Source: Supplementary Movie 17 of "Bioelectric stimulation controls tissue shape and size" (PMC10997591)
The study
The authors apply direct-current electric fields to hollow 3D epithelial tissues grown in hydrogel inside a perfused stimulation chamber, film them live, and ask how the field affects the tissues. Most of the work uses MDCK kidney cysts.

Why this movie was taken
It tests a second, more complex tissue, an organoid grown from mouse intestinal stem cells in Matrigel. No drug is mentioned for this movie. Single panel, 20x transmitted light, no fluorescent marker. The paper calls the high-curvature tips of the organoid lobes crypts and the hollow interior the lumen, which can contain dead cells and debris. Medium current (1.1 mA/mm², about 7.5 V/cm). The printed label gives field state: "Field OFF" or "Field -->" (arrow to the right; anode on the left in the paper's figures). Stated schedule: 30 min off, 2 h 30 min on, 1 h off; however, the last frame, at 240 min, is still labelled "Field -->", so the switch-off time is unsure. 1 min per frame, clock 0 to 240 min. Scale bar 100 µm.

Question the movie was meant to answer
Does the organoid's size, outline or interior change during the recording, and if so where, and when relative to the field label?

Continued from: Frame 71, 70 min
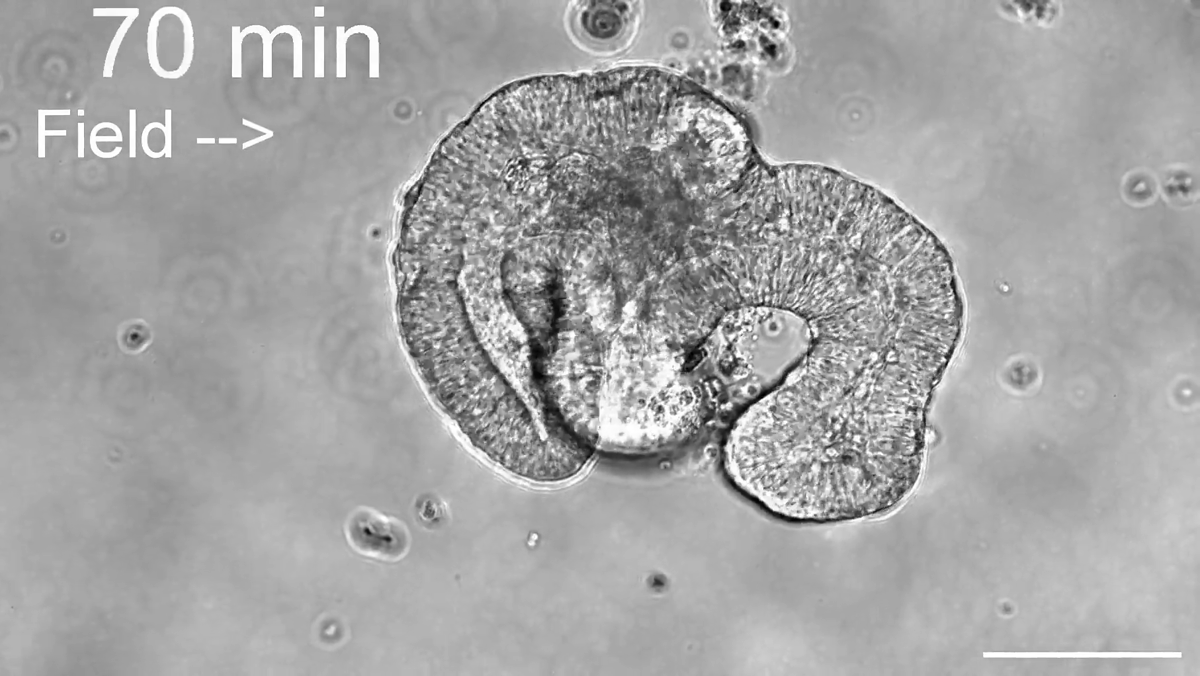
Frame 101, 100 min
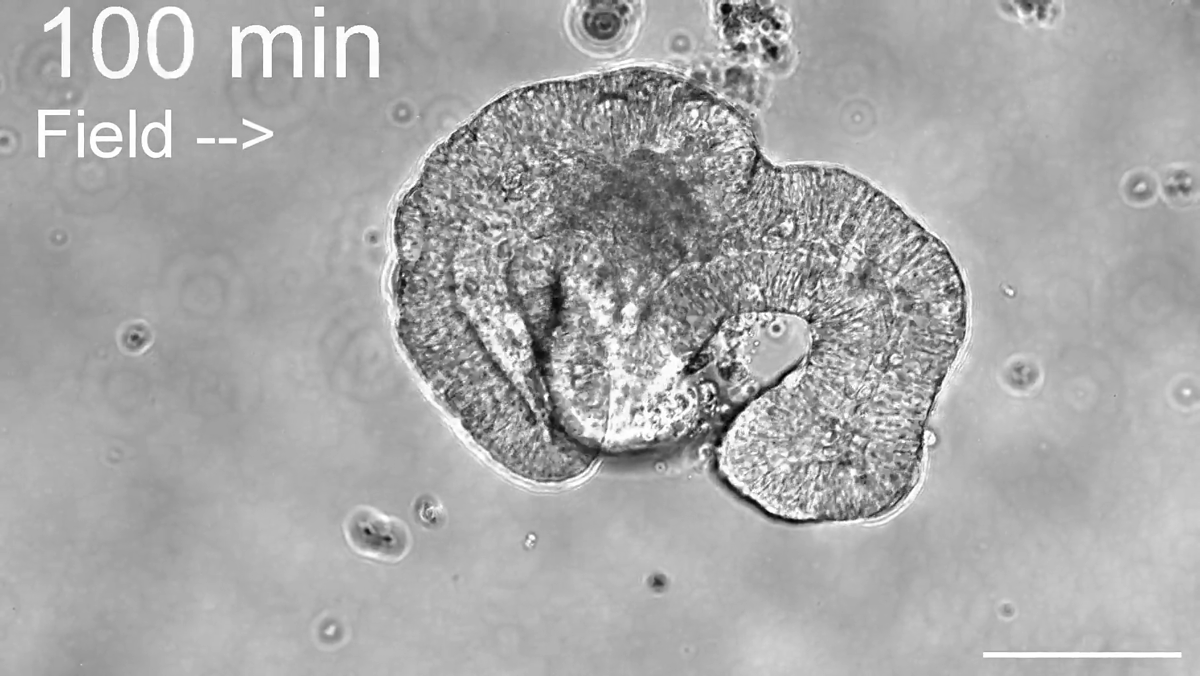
The epithelium still shows no clear inflation after 70 minutes of field: its width changes by less than about 1%, and the luminal gain suggested at 70 minutes doesn't develop into steady expansion. The anode-facing cavity stays open without a further clear gain in width, while its interior becomes more granular and its apical borders less distinct. Shed cells or mucus could be collecting there, but texture also changes across the upper body, so a shifting optical section is at least as likely.

The gel pocket narrows again, as its roof descends by about 3 µm and the anode-distant crypt tip edges inward by a similar amount. Its outer contour barely moves, so the tissue is probably thickening or bending slowly, rather than being pushed outward by luminal pressure. An arched line above the pocket sharpens from about 80 minutes, probably the apical border of the roof's columnar cells.

The anode-facing basal edge smooths by about 90 minutes, but a single rounded bulge stands out there again at 100, with a small clear body just inside it. It could be a bleb or a swollen cell. The sheet remains continuous, so any damage there is local.

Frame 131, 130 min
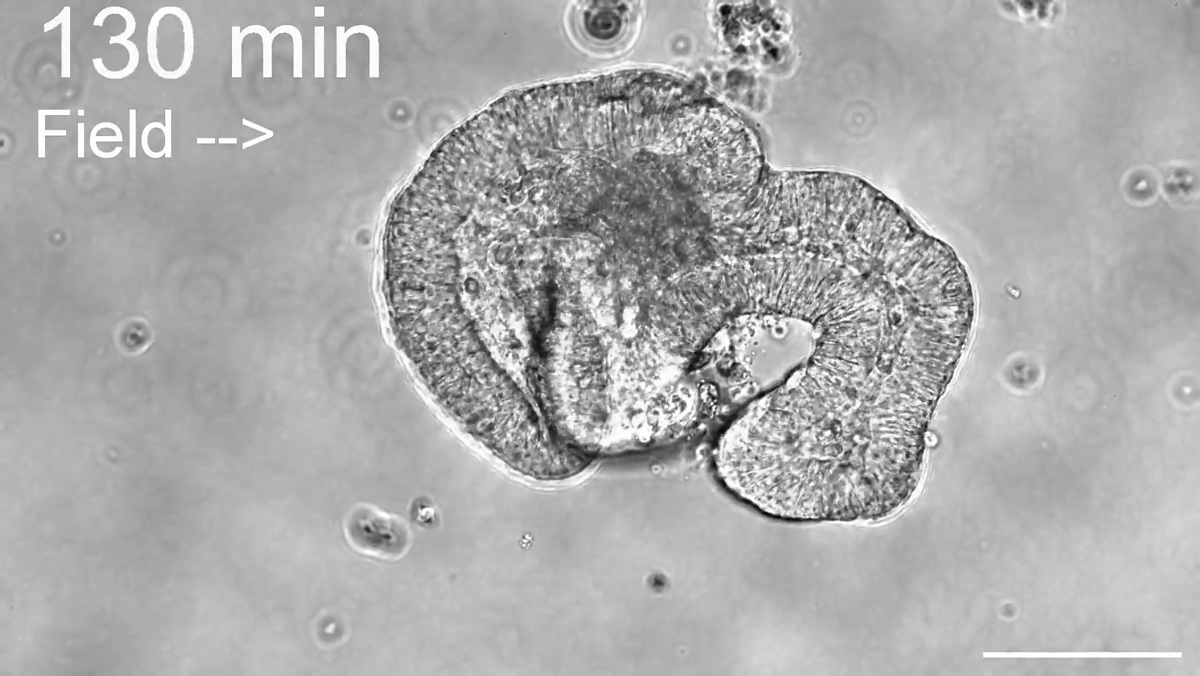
The organoid now enlarges faster than over the previous half hour. Over these 30 minutes it widens by about 2%, as its anode-facing edge moves outward by up to 5 µm and the upper cathode-facing shoulder by 2-3 µm. Nearby gel particles shift only about 1 µm. The anode-facing advance is gradual. Overall height does not increase, so this is local bulging rather than uniform inflation.

The luminal space beside the anode-facing wall appears broader toward its upper end, where a curved apical border emerges by 120 minutes and small round bodies, probably shed cells, persist inside. Slow ion and water entry is plausible, but the wall beside it also looks thicker. Pressure alone should flatten these columnar cells, so cell swelling, lengthening or a changed optical section may contribute.

The notch above the cathode-facing lobe deepens slightly, while the gel pocket stops narrowing. The sheet remains continuous.

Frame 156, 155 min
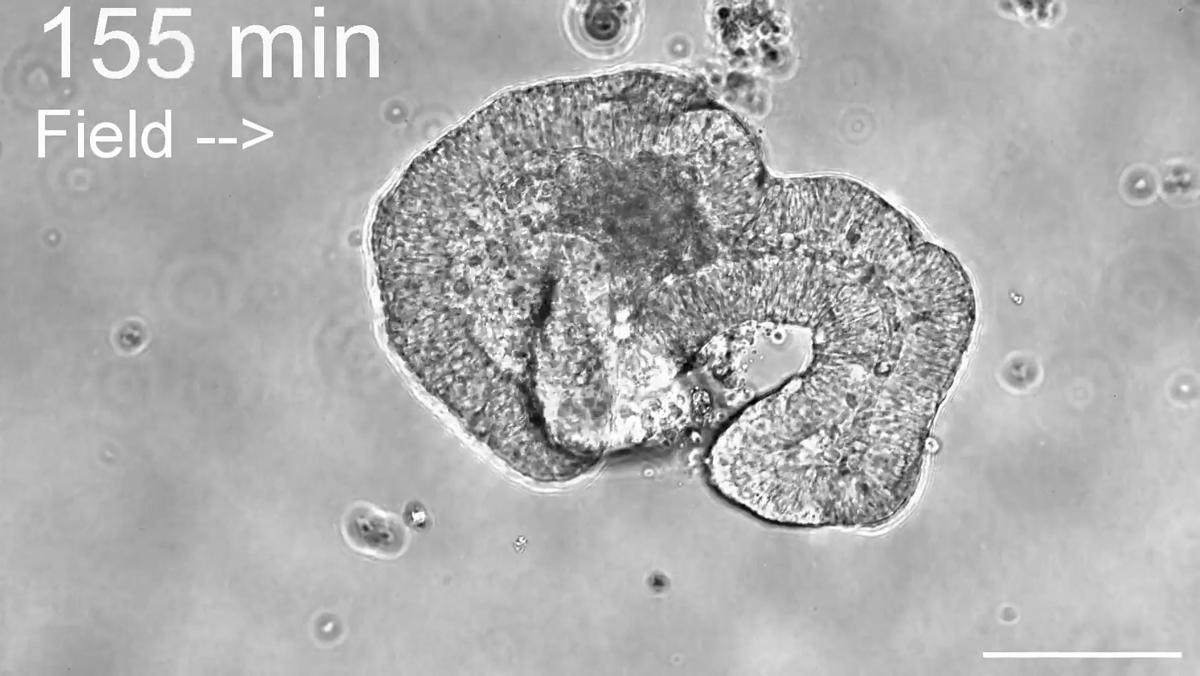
The organoid keeps enlarging slowly on both sides, but without visible lumen inflation. Its anode-facing basal edge advances by up to 5 µm, with gel particles on that side drifting 1-2 µm the same way. The upper cathode-facing edge moves out 2-3 µm, and overall width grows by 1-2%.

Inside the anode-facing lobe, the cavity gradually loses its clear space and most of its apical border, and by 151 minutes granular tissue with small round bodies occupies much of it. Gel particles keep nearly the same focus throughout, so the tissue itself has probably changed: the wall may be thickening into the lumen, the lobe may be tilting, or shed cells may be collecting. The columnar striations there also become more speckled, which would fit cells cut obliquely. One round body stays in place beside the wall, so some lumen probably remains around it.

The gel pocket's roof descends about 4-5 µm and the notch above the cathode-facing lobe deepens similarly, while a second dent sharpens on that lobe's shoulder. The anode-distant crypt tip also shifts further inward after 150 minutes. This suggests folding rather than pressure-driven rounding; the sheet remains continuous.

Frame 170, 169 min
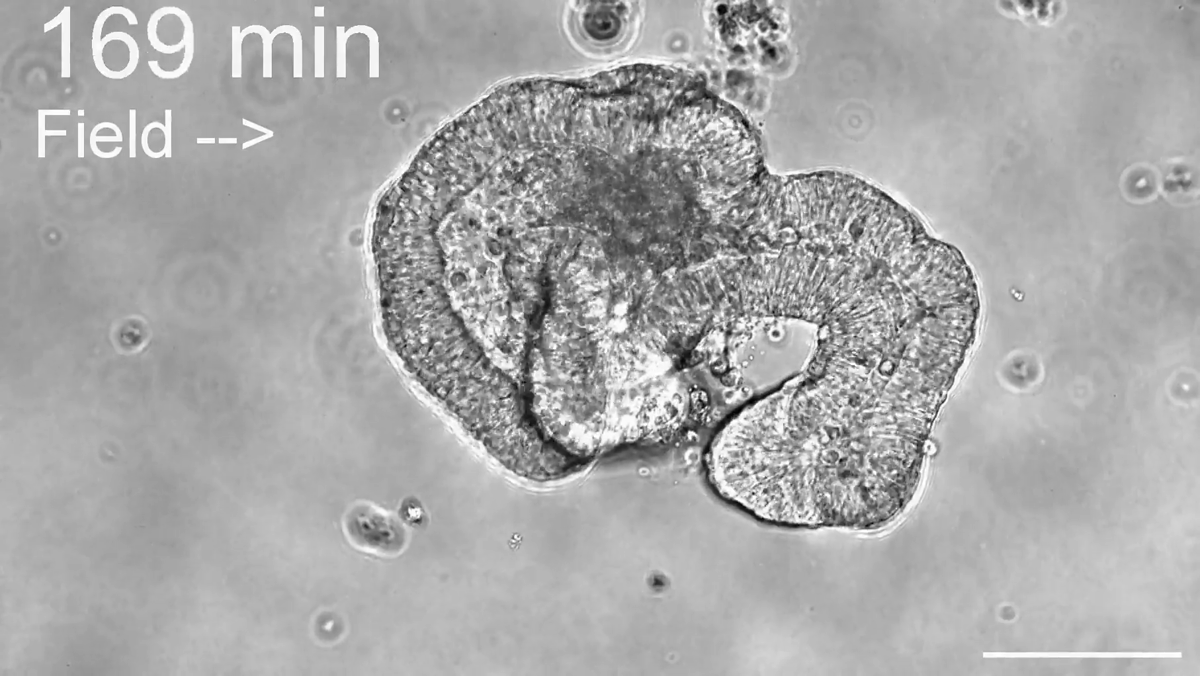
The anode-facing lobe again shows a lumen with a continuous apical border, which probably never fully closed. The border reappears at about 157-160 minutes and is sharp by 162, enclosing a broad space with round bodies, probably shed cells, one of which stayed visible while the border was lost. Opposite it, a fine arched line marks what is probably the apical surface of the infolded wall. Gel particles keep nearly the same focus, so the return is better explained by the lobe refilling or tilting back than by refocusing.

From 160 to 169 minutes, the apical border also moves outward by roughly 3-5 µm while the basal edge stays put, so the columnar layer looks thinner. Slow fluid gain could be flattening these cells, although a tilt of a sloping wall could look similar. Radial striations also sharpen in the anode-distant crypt.

The upper wall on the anode side rises 2-4 µm and the organoid widens by about 1%, mostly at its cathode-facing edge. The gel pocket reopens slightly, and the crease below the upper edge lengthens, so the sheet is still folding rather than rounding under pressure.

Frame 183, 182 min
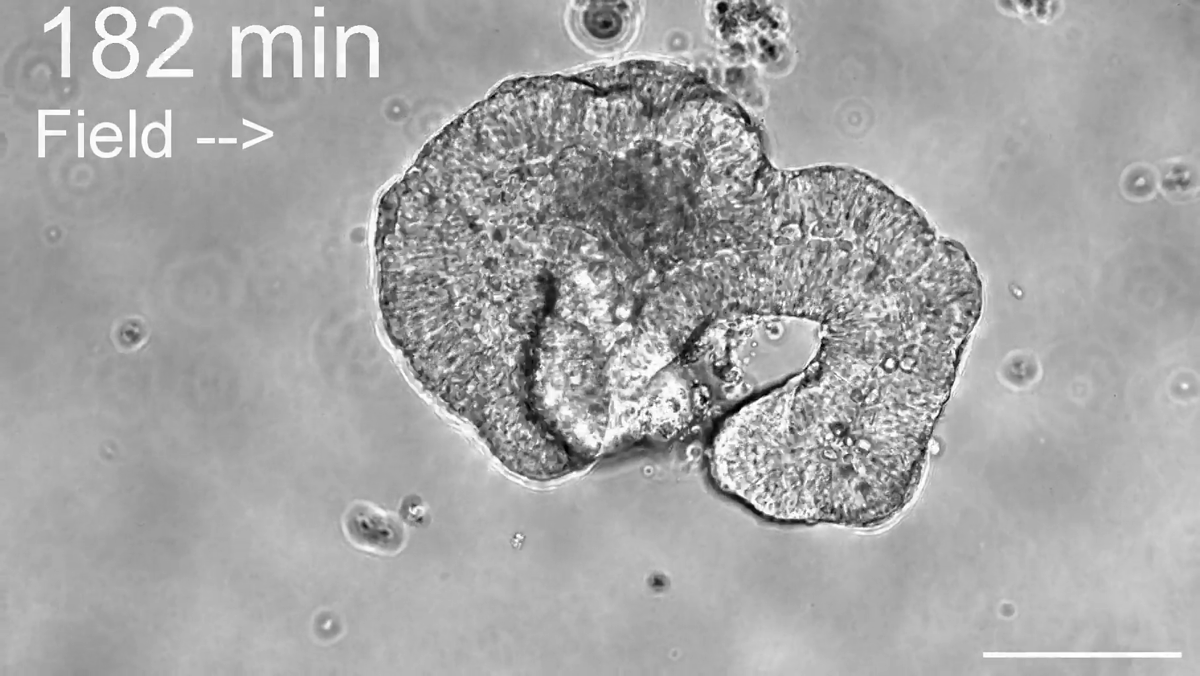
The anode-facing crypt probably loses its open lumen between 180 and 182 minutes, just as the current is scheduled to stop. Until 180 the epithelium holds its fluid balance: the apical border, the arched fold opposite it and the round bodies between them, probably shed cells, all stay nearly in place. Then the border breaks up within two minutes and speckled columnar tissue fills the space.

The label still reads on, but gel particles across the field shift focus from 181 minutes, opposite to their shift when the field came on, so the current probably did stop. That also moves the optical section. However, the particles at 182 look as they did at about 115 minutes, when the cavity was plainly open, so focus alone does not explain its loss. If the current was holding ions and water in the lumen, stopping it would remove the pressure keeping the apical surfaces apart.

The outline barely follows: width is unchanged and the visible area of the organoid falls by only about 1%. Fluid leaving this fast should draw the wall inward unless the cells thickened or the lobe flattened in depth, which this single plane cannot show. The sheet remains continuous, with no visible rupture.

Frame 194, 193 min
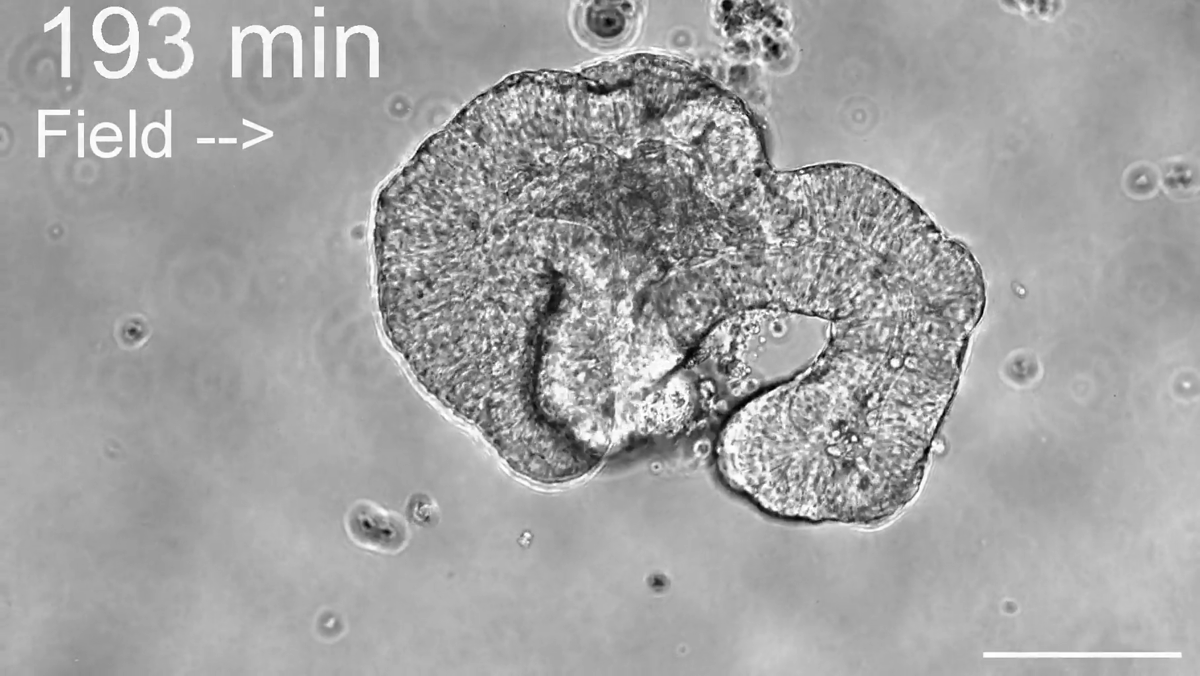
The anode-facing lumen stays closed to view while the organoid's outline begins to grow again. Gel particles now look as they did at about 75-90 minutes, when this crypt held an open cavity, yet columnar tissue still fills the space. This favours real narrowing of the lumen after 180 minutes over a change of optical section alone.

The epithelium pushes its upper wall outward by about 3 µm over these 11 minutes, while nearby gel particles move about 1 µm, so the organoid becomes about 1% taller; its width grows by less than 1%. With no fluid space visible, cell swelling, growth or unfolding of this part of the sheet are likelier than luminal filling.

The gel pocket also reopens. Its roof rises about 3-4 µm and the anode-distant crypt tip backs away by up to 5 µm, mostly before 187 minutes, reversing part of its earlier inward bending. Such a quick partial reversal suggests that some of the bend depended on the current, though refocusing may exaggerate it. The lower tip of the anode-facing lobe shifts similarly toward the cathode, partly carried by the gel.

The arched line on the infolded wall reappears by about 188 minutes, so that apical surface persists, now with tissue close against it.

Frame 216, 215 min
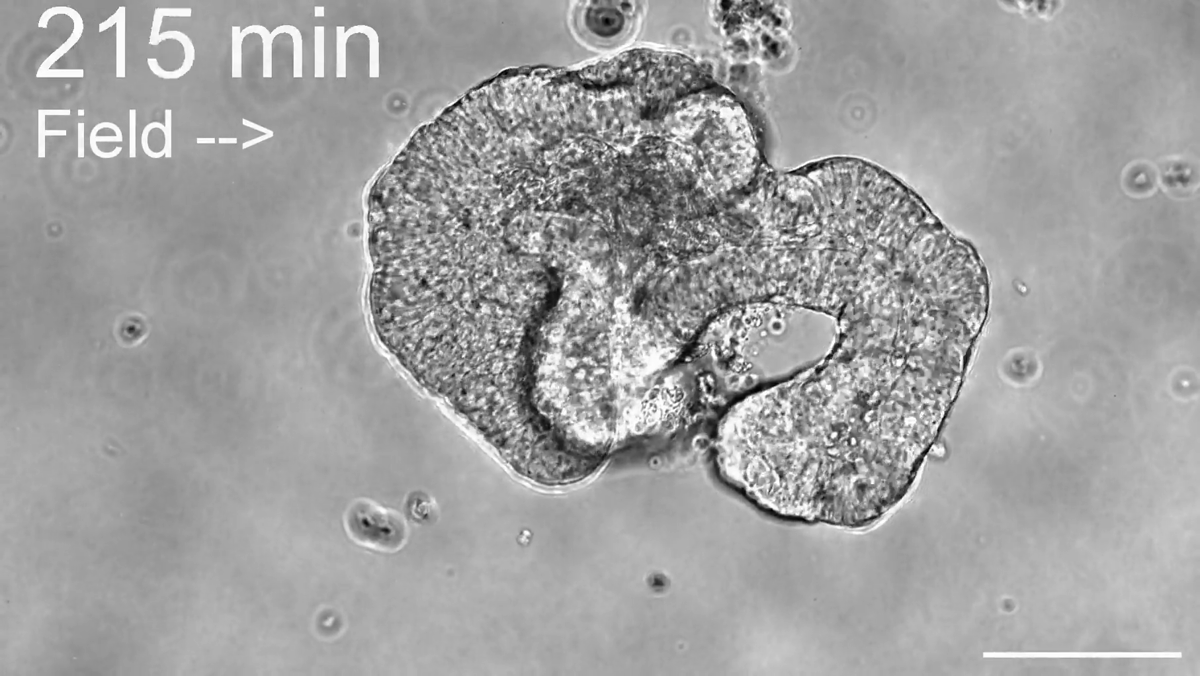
The organoid is now enlarging in both width, by about 2%, and height, by 1-2%, which fits tissue-wide gain better than the earlier one-sided bulging. The anode-facing edge advances 4-5 µm, the upper wall 2-4 µm and the cathode-facing edge 2-3 µm, all gradually, while nearby gel particles move only about 1 µm.

No fluid space opens in the anode-facing crypt, so luminal filling is not the obvious driver. Cell swelling, growth or unfolding of the sheet are likelier. The apical outline of the infolded wall extends around its anode-side end as a granular band beside it, probably shed cells, becomes clearer, so a narrow lumen probably remains between closely apposed surfaces.

The gel pocket widens as its roof rises about 5-6 µm and its cathode-side wall retreats about 5 µm, continuing the relaxation of the earlier inward bending. The notch above the cathode-facing lobe persists, so the organoid isn't rounding up. The current has probably been off since about 180 minutes despite the label, yet the outline grows at least as fast as before, so this growth does not need the field.

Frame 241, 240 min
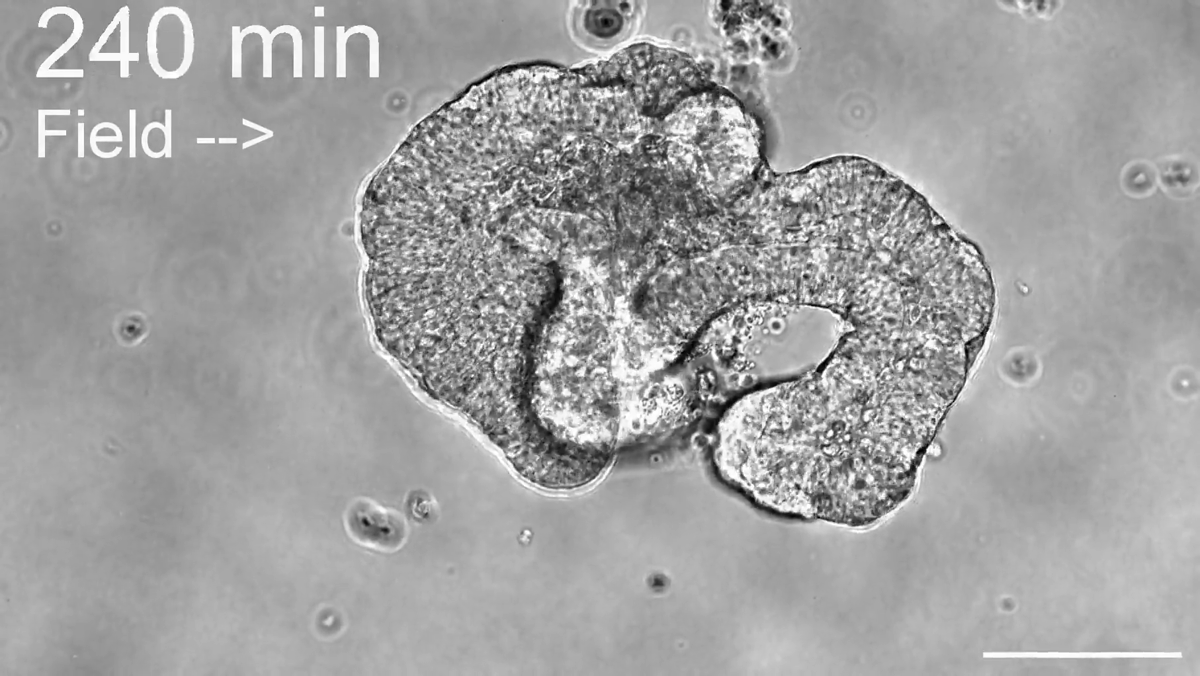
The epithelium is still slowly enlarging as the recording ends, with no open lumen to account for it. It widens by another 1-2%: the upper anode-facing edge advances up to 4 µm, the cathode-facing edge 2-3 µm and the upper wall 2-3 µm, while gel particles barely move. The seam between the apposed apical surfaces, running from the central lumen toward the anode-distant crypt, becomes more continuous without its walls parting. Cell swelling, growth, unfolding or slow hidden filling could all contribute.

The sheet also folds more sharply. The gel pocket's closed end lengthens by about 5 µm into a pointed cusp, mostly after 223 minutes, while its roof stops rising, and small dents sharpen along the cathode-facing contour. Dominant luminal pressure would more likely smooth these folds.

Compared directly with the start, the organoid ends about 14-15% wider, roughly two-thirds of it gained after 100 minutes, with no visible rupture. The outline has kept growing for an hour after the current probably stopped, and the anode-facing cavity has not reopened. The cavity therefore follows the field much more closely than the size of the tissue does, though there is no unstimulated control.

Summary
This organoid is a sealed, folded epithelium whose lumen volume depends on ion and water transport, opposed by tissue tension and the matrix. Without the field, its apical surfaces stay close together while its outline creeps outward by 1-2%. After the field comes on at about 30 minutes, a cavity opens in the anode-facing crypt by 34-36 minutes. It probably holds fluid and shed cells, is clear at 70, partly obscured around 140-155, and broadest at 162-180. Between 180 and 182 minutes it gives way to columnar tissue and does not return. Meanwhile the organoid widens by about 4% by 70 minutes, 10% by 169 and 14-15% by 240, when it is also 6-7% taller. The sheet stays continuous but folds further. Ion-driven filling could explain the cavity; the outline growth probably needs cell swelling, growth or unfolding as well. Transport itself is not visible.

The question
Yes: interior, outline and size all change, but with different timing. The interior follows the field. The anode-facing lumen opens within minutes of the label changing and closes within two minutes of the scheduled switch-off. The label still reads on, but gel particles shift focus when the field starts and shift partly back from 181 minutes, so the current probably stopped on schedule. These focus shifts also move the optical section, so they sharpen both events. They do not explain the closure: after 186 minutes the gel is in about the same focus as at 60-100 minutes, when the cavity was open. The authors' own caption says that the left, anode-side crypt inflates significantly with stimulation.

Size is less tied to the field. Relative to nearby gel, the anode-facing edge advances roughly 25 µm overall, starting before stimulation, and the upper cathode-facing shoulder about 15 µm, mostly after 70 minutes. The upper wall rises mainly after 169. Width grows at about 3% per hour under current and at least as fast afterwards. One organoid without an unstimulated control cannot establish causation.

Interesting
The anode-facing crypt opens a cavity, while the anode-distant crypt shows only a slit. In a second organoid filmed on the same schedule, an anode-side crypt opened from 31 minutes and inflated far more, then largely deflated between 130 and 178 minutes, before switch-off, while its cathode-side crypts stayed closed. Filling may depend on field direction or on local cell type and stiffness. Confidence is moderate to high for the difference, low for its cause; reverse the field and image a luminal dye in 3D, with and without CFTR or NKCC1 inhibitors.

The lumen closes without the outline shrinking by more than 1-2%, and the sheet then enlarges without rounding. Cells may thicken as the lumen empties, or the crypt may flatten in depth. Confidence is moderate that the lumen narrowed, low for how. Membrane-labelled volumetric imaging could separate cell from lumen volume.

The anode-distant crypt tip swings toward the middle lobe by about 30 µm relative to gel. It moves about 0.3 µm/min before stimulation, fastest at roughly 1 µm/min from 36 to 50 minutes, and backs away by up to 5 µm just after 180. An intrinsic crypt bending may therefore be increased by the current. Confidence is moderate for the movement, low for the mechanism; test with unstimulated controls, myosin reporters and blebbistatin.

